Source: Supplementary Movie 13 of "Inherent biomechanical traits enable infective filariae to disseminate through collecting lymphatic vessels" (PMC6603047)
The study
The authors fluorescently label live infective larvae of the filarial nematode Litomosoides sigmodontis, a parasite of rodents, and image them in mouse skin and in a microfluidic device to study how they travel. For comparison they use nematodes isolated from soil, a mixture of free-living bacterivores and plant parasites that are not parasites of vertebrates.

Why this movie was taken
It introduces the soil-derived nematodes, before the paper's skin experiments with them. The worms were extracted from soil samples with a Baermann funnel and vary in size. They are wild worms with no genetic modification. Red is taken to be TRITC, an amine-reactive dye applied to the live worms; it labels the worms and does not report any activity. There is one panel and one colour. The clock runs from 0 to 8.145 s over 39 frames, about 0.2 s apart. Scale bar 750 µm. The text does not state the surrounding medium; the worms appear to be outside host tissue, but this is not certain.

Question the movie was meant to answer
What do the labelled soil nematodes look like, and how, if at all, do they move?

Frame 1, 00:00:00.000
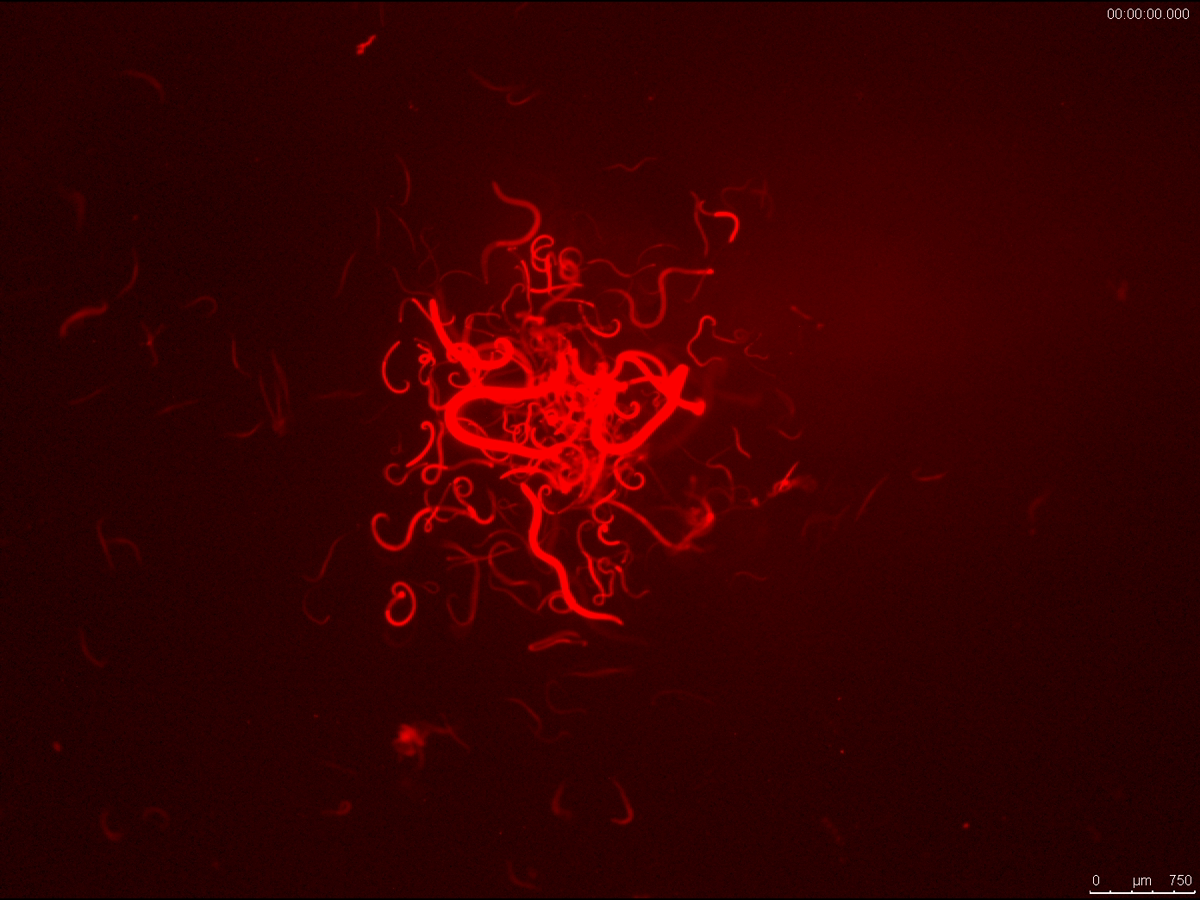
These are mixed wild soil nematodes, and the film asks whether the labelled worms move and by what kind of body bending. In nematodes generally, a flexible collagen-rich cuticle encloses a pressurised body cavity and the muscles of the body wall run only lengthwise. Motor neurons contract the dorsal muscle while relaxing the ventral, then the reverse, and bends passed along the body push against the surroundings to give thrust. TRITC reacts with amines on proteins; in filarial larvae it labels the surface and also internal structures such as the nerve ring (PMC6978462), so it probably shows whole bodies here, not muscle or nerve activity.

The worms here are very unequal: the thickest are at least 1.3 mm long and about 80 µm across, while many are only 250-450 µm, as expected from a mix of species and larval stages. Many are tangled in a central clump, with others scattered singly around it. They may have settled or been swept together, since a single frame cannot show active aggregation. Several hold S-shaped bends, which fit dorsoventral undulation, while others form C shapes, hooks or near-closed rings. Posture alone cannot separate swimming from resting or dead worms. Baermann extraction favours motile animals, so many were probably active before staining. Fainter worms may be thinner, less stained or out of focus, so dimness does not mean poor health.

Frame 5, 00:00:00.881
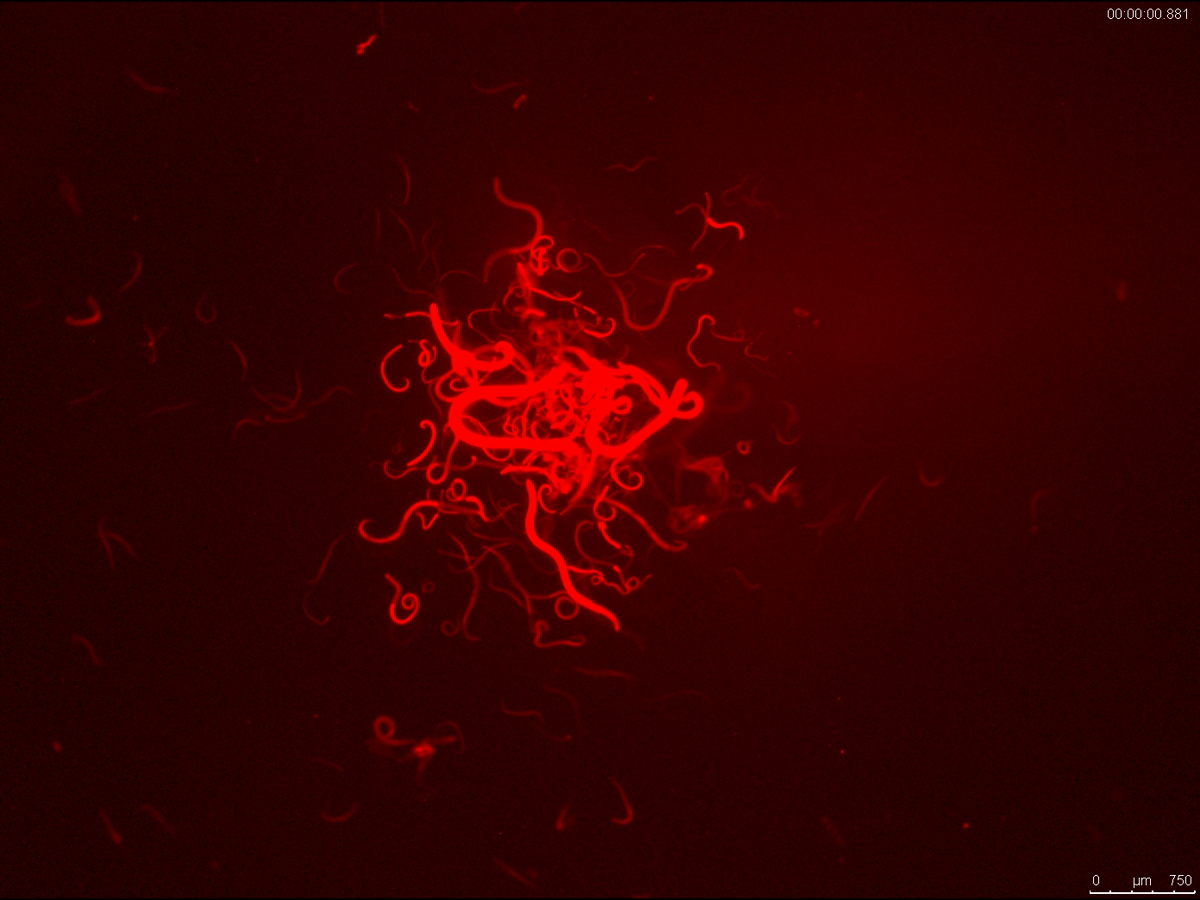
Many of the worms are alive and bending under their own muscle power: within 0.9 s neighbours change shape in different ways while the clump stays put, which a shared current would not produce. The coiled worm at the clump's lower left edge uncoils one end while the rest stays curled, and a hooked worm at the upper right opens into a shallow S. Local changes like these suggest that body regions are controlled partly separately, with muscle contracting on one side while the other lengthens.

The thickest worms hold their main loops and mostly move their ends, one tip curling into a hook. Their size and entanglement probably limit them. Small, faint worms around the clump also re-bend, so weak labelling does not mean inactivity, while a few C-shaped worms hardly change and may be resting or dead.

Most worms bend with little net travel. Probably they thrash without enough grip or a coordinated travelling wave, though under a second is too short to judge progress.

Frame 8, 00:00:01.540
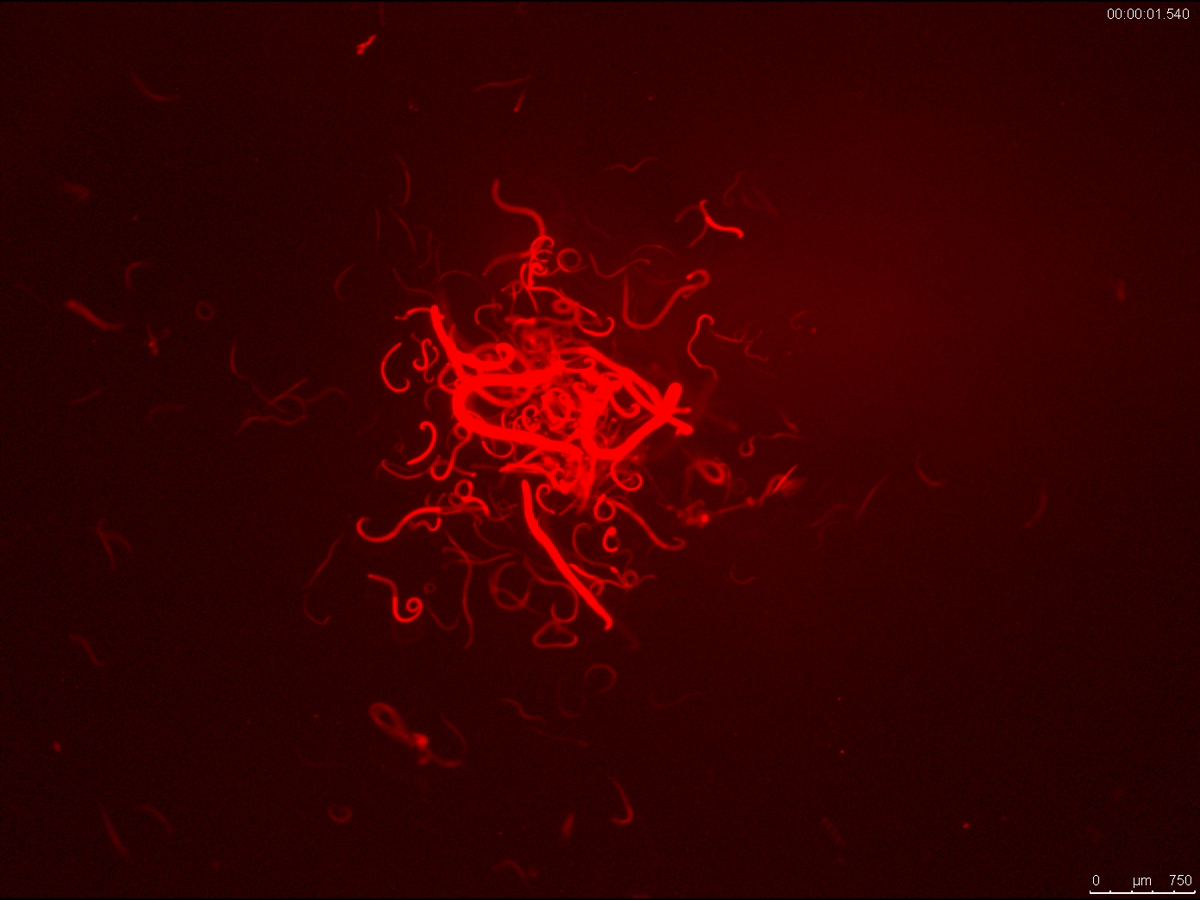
The clumped worms keep bending without travelling, and the speed differs with size: small worms re-pose within a few tenths of a second, while large ones unbend more gradually. The thick worm below the clump loses its S-bends and becomes almost straight over 0.66 s, its ends staying nearly in place. Its contracted muscle is probably relaxing while body pressure and the elastic cuticle restore the shape, perhaps helped by contraction on the opposite side. This corrects my earlier view that thick worms move mostly their ends; that fits the entangled loops better, where one hooked tip has now opened while the main loop holds.

A faint worm below the clump curls from nearly straight into an open ring, and a hooked worm on the far left bunches up, then extends. Such large bends fit the thrashing known from nematodes in liquid. One small free worm near the lower edge has also shifted about 0.14 mm since the start, so it is making some progress. The coiled worm at the lower left mainly shifts its free end, and several C-shaped worms stay still, so activity varies between individuals.

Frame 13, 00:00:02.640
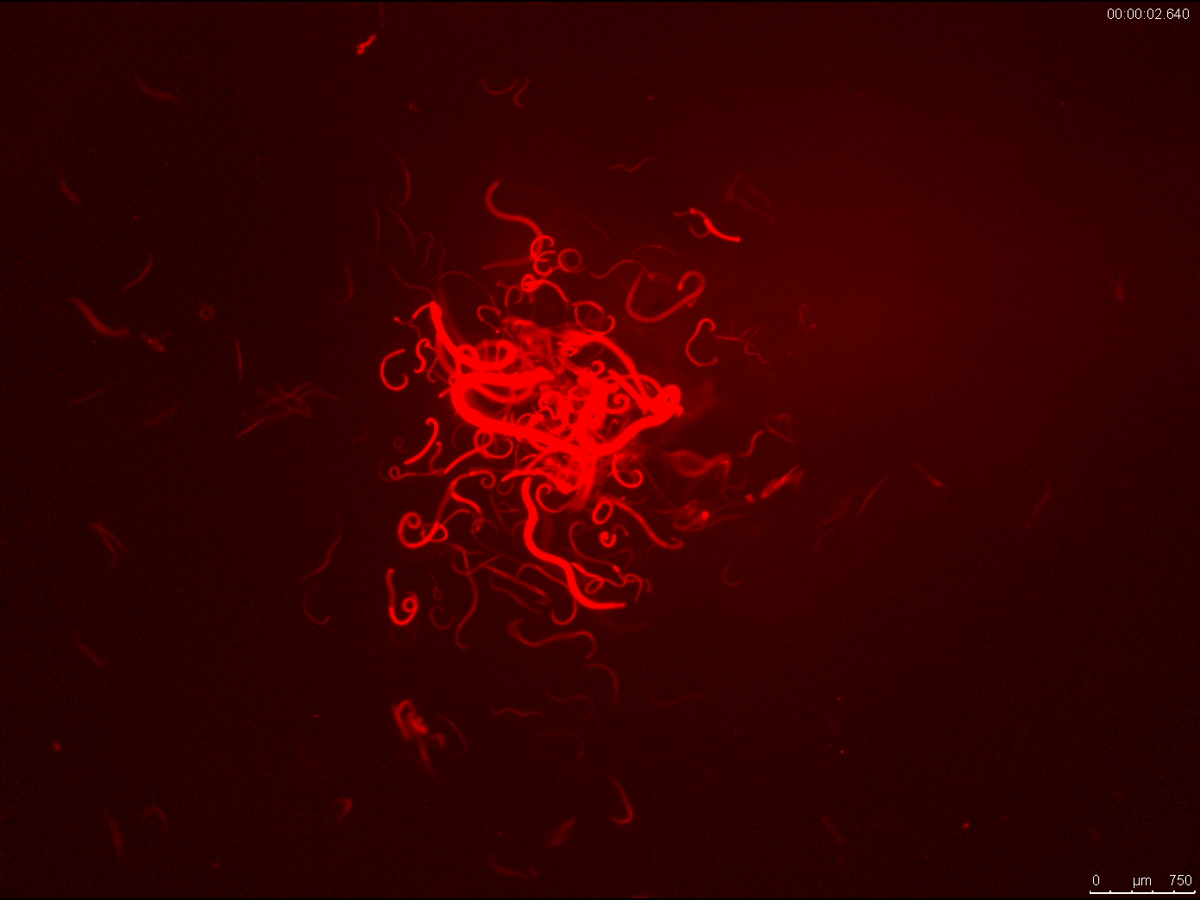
The thick worm below the clump is now bending again, so its straight posture was probably a moment between bends. It curves first gently and then into a clear S over about 0.9 s, its upper end staying beside the clump while the lower end turns sideways. This weakens my earlier reading of passive relaxation: alternating dorsal and ventral contraction, with opposite curves at different points along the body, fits better.

Smaller worms cycle faster. Well below the lower-left coils, several worms are caught together in a small bright knot, and the looped one springs almost straight and re-coils within about 0.44 s; the worm just right of the clump repeatedly opens and closes its ring. Such rates resemble thrashing in liquid, where healthy C. elegans can exceed four side-to-side strokes per second (PMC2729753), so sampling every 0.22 s could miss strokes. Longer bodies probably bend more slowly because they meet more drag.

Other worms change only regionally: one left of the thick worm winds its outer end into a tight coil. The clump stays in place; only a few small free worms shift, by up to about a tenth of a millimetre.

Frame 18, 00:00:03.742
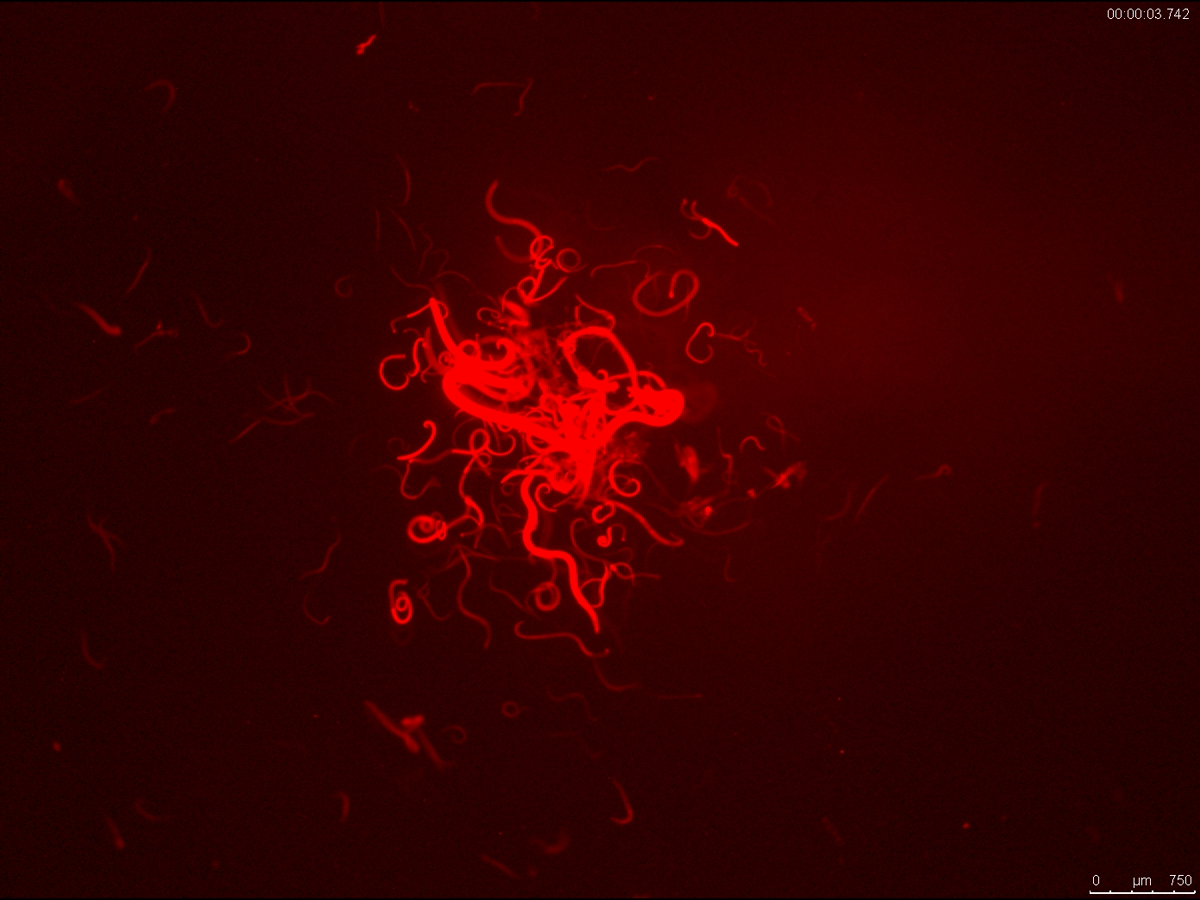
Many worms now curl strongly toward one side, which suggests that coiling is active posture here, not rest. Of the two coiled worms at the lower left, the upper throws its body out into a long hook and then winds into a tight ring within about 1.1 s; the lower draws in its straight limb and stays coiled. The large hooked worm above and right of the clump closes more slowly. Sustained contraction along one side would produce such coils, and reversal would open them. C-shaped worms flanking the clump also tighten slightly, so holding a C is weak evidence for death.

The thick worm below the clump swings its free end from sideways to downward, while its mid-body bends persist and its upper end stays put. Inside the clump, the right-hand large loop rounds out, so entanglement restrains the big worms without immobilising them. Flexing is vigorous, but most worms in and around the clump gain little distance. The small free worm near the lower edge moves another 0.1 mm in this 1.1 s, while a C-shaped neighbour does not move at all. Bending can therefore give thrust here, which weakens my earlier idea of poor grip; tangling and coiling probably hold the others back.

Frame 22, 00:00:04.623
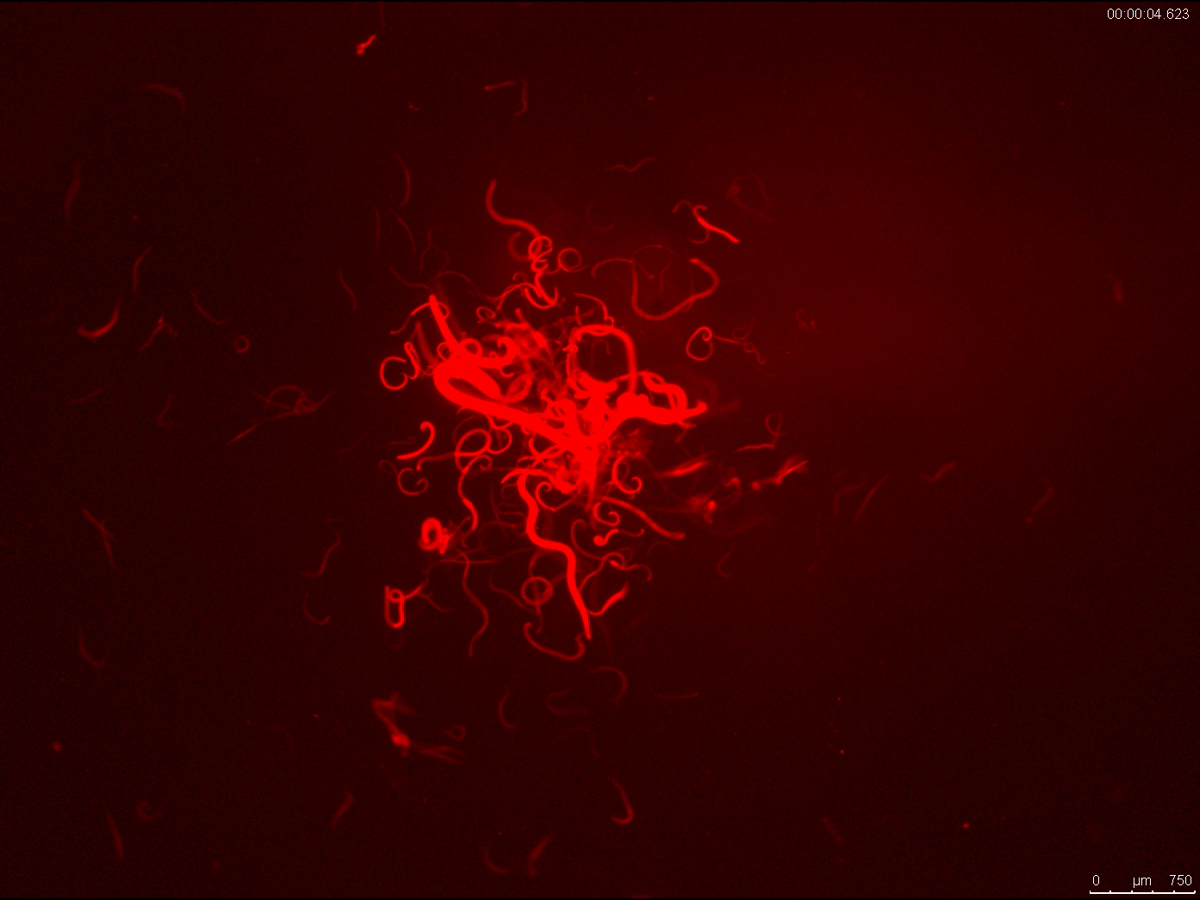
The worms keep switching between coiling and uncoiling, and one large worm shows the two phases can differ in speed. The hooked worm above and right of the clump stays a closed loop for about 0.4 s, then opens into a broad U within the next 0.44 s. This qualifies my size-speed rule: a long body can unbend quickly, probably when contraction shifts to the opposite side while cuticle and body pressure help it spring open.

At the lower left, the lower coiled worm extends a limb while keeping a tight ring, as the upper one stays coiled, so body regions still act separately. A slender end at the clump's right margin repeatedly sharpens and blurs, probably swinging through the focal plane, which would mean that bending is not confined to one plane. The thick worm below the clump keeps its mid-body S and only slightly shifts its free end. Loops within the clump also reshape, yet most worms stay put, so this is still vigorous flexing with little net travel.

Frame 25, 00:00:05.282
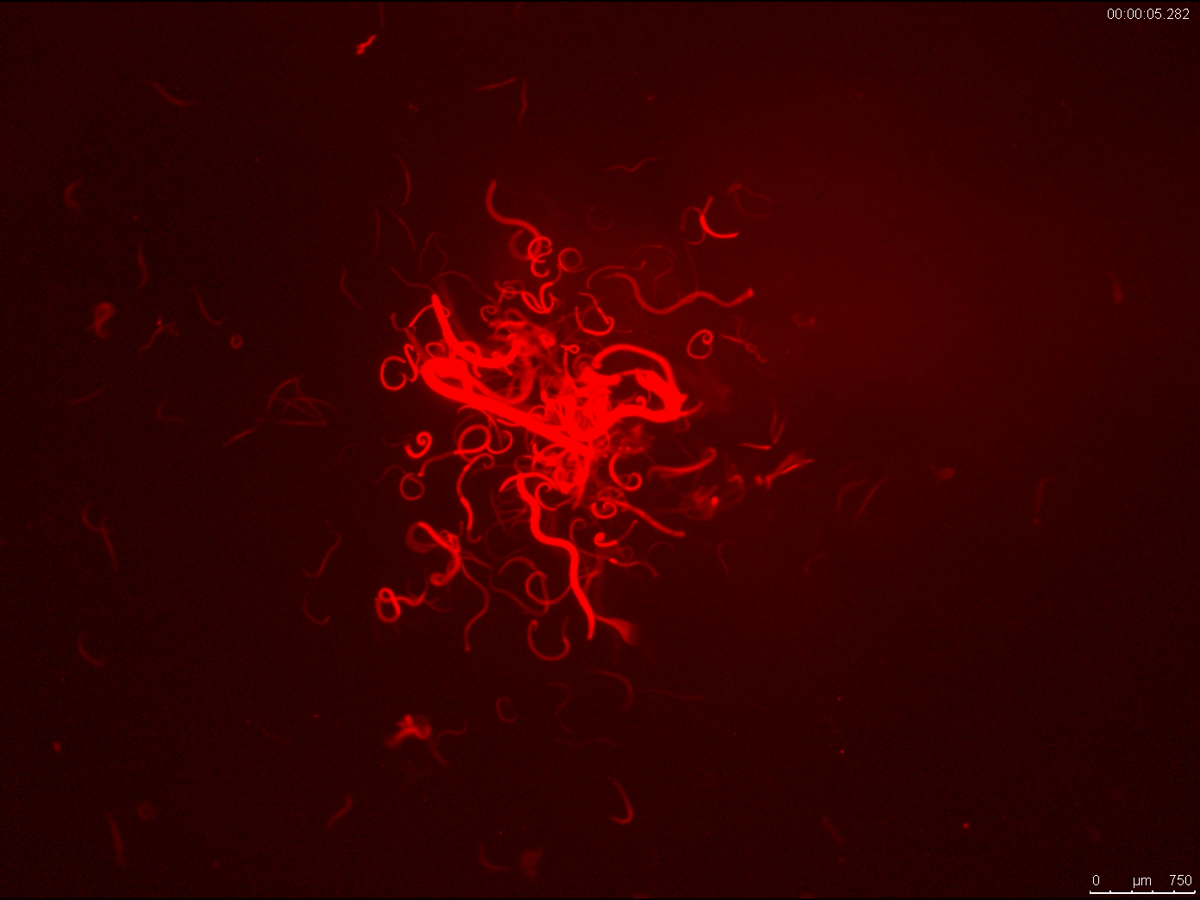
The large worm above and right of the clump opens by unrolling toward its outer end. Having opened into a U, it lifts that end and then stretches into a chain of alternating bends within 0.66 s, so dorsal and ventral muscles are probably contracting in opposite phases at successive points. A bending wave would require these curves to move along the body, and in this interval the worm mainly unrolls. Its outer end reaches outward while the rest stays near its old place, so this is extension rather than clear travel.

Coiling and uncoiling are not synchronised between neighbours. At the lower left, the upper coiled worm unwinds into a hooked S while the lower keeps its ring and only ripples its limb; just left of the clump, another winds from an open hook into a tight spiral. Different timing again argues for individual motor activity, not flow.

The clump's right-hand loop flattens while its left-hand loop is drawn out long and narrow, so the tangled large worms are still reshaping it. A slender worm beside the thick worm sweeps its free end through a wide arc. The thick worm itself barely changes, so it may be pausing.

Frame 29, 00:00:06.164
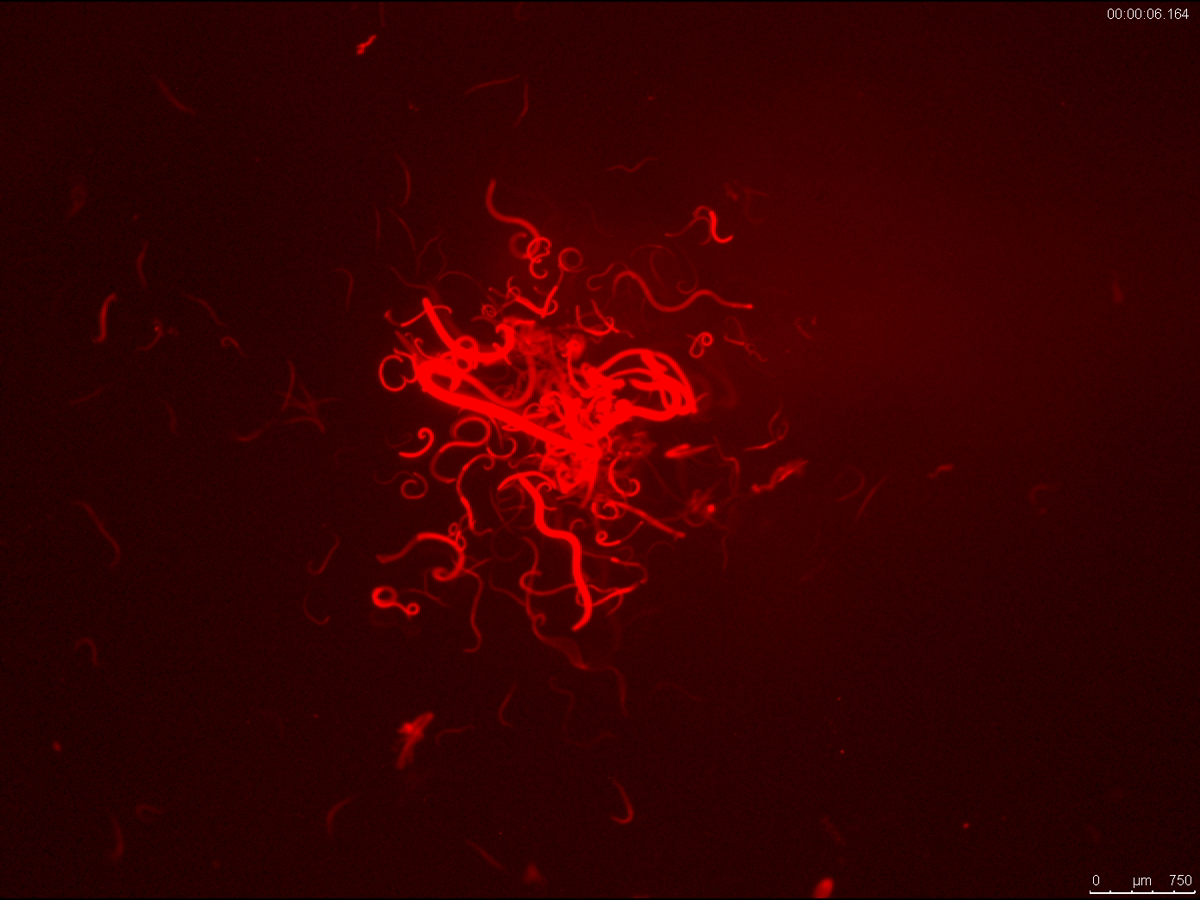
Coiling is now giving way to extension in several worms, and the release can be very fast. The worm below the thick worm's free end closes from a C into a ring, then throws itself out into a long, blurred curve within about 0.22 s, probably as contraction changes sides and the elastic cuticle helps it open. At the lower left, the upper worm spreads into a broad arch while its neighbour keeps its ring and curls the opposite end into a second, smaller one, so both ends can coil at once. The tight spiral left of the clump also reopens into a hook.

The long worm above and right of the clump keeps its chain of bends, but they are not fixed: a middle bend moves about 70 µm toward the outer tip, while the tip drops without advancing. This is what a slow bending wave could look like, though it is too small a shift to be sure. The clump's right-hand loop separates into several strands, suggesting multiple bodies or body segments lie together there. At the lower edge a worm's end pushes into view from outside the field. The worms in and around the clump still flex mostly in place, whereas the small free worm near the lower edge has moved about half a millimetre since the start.

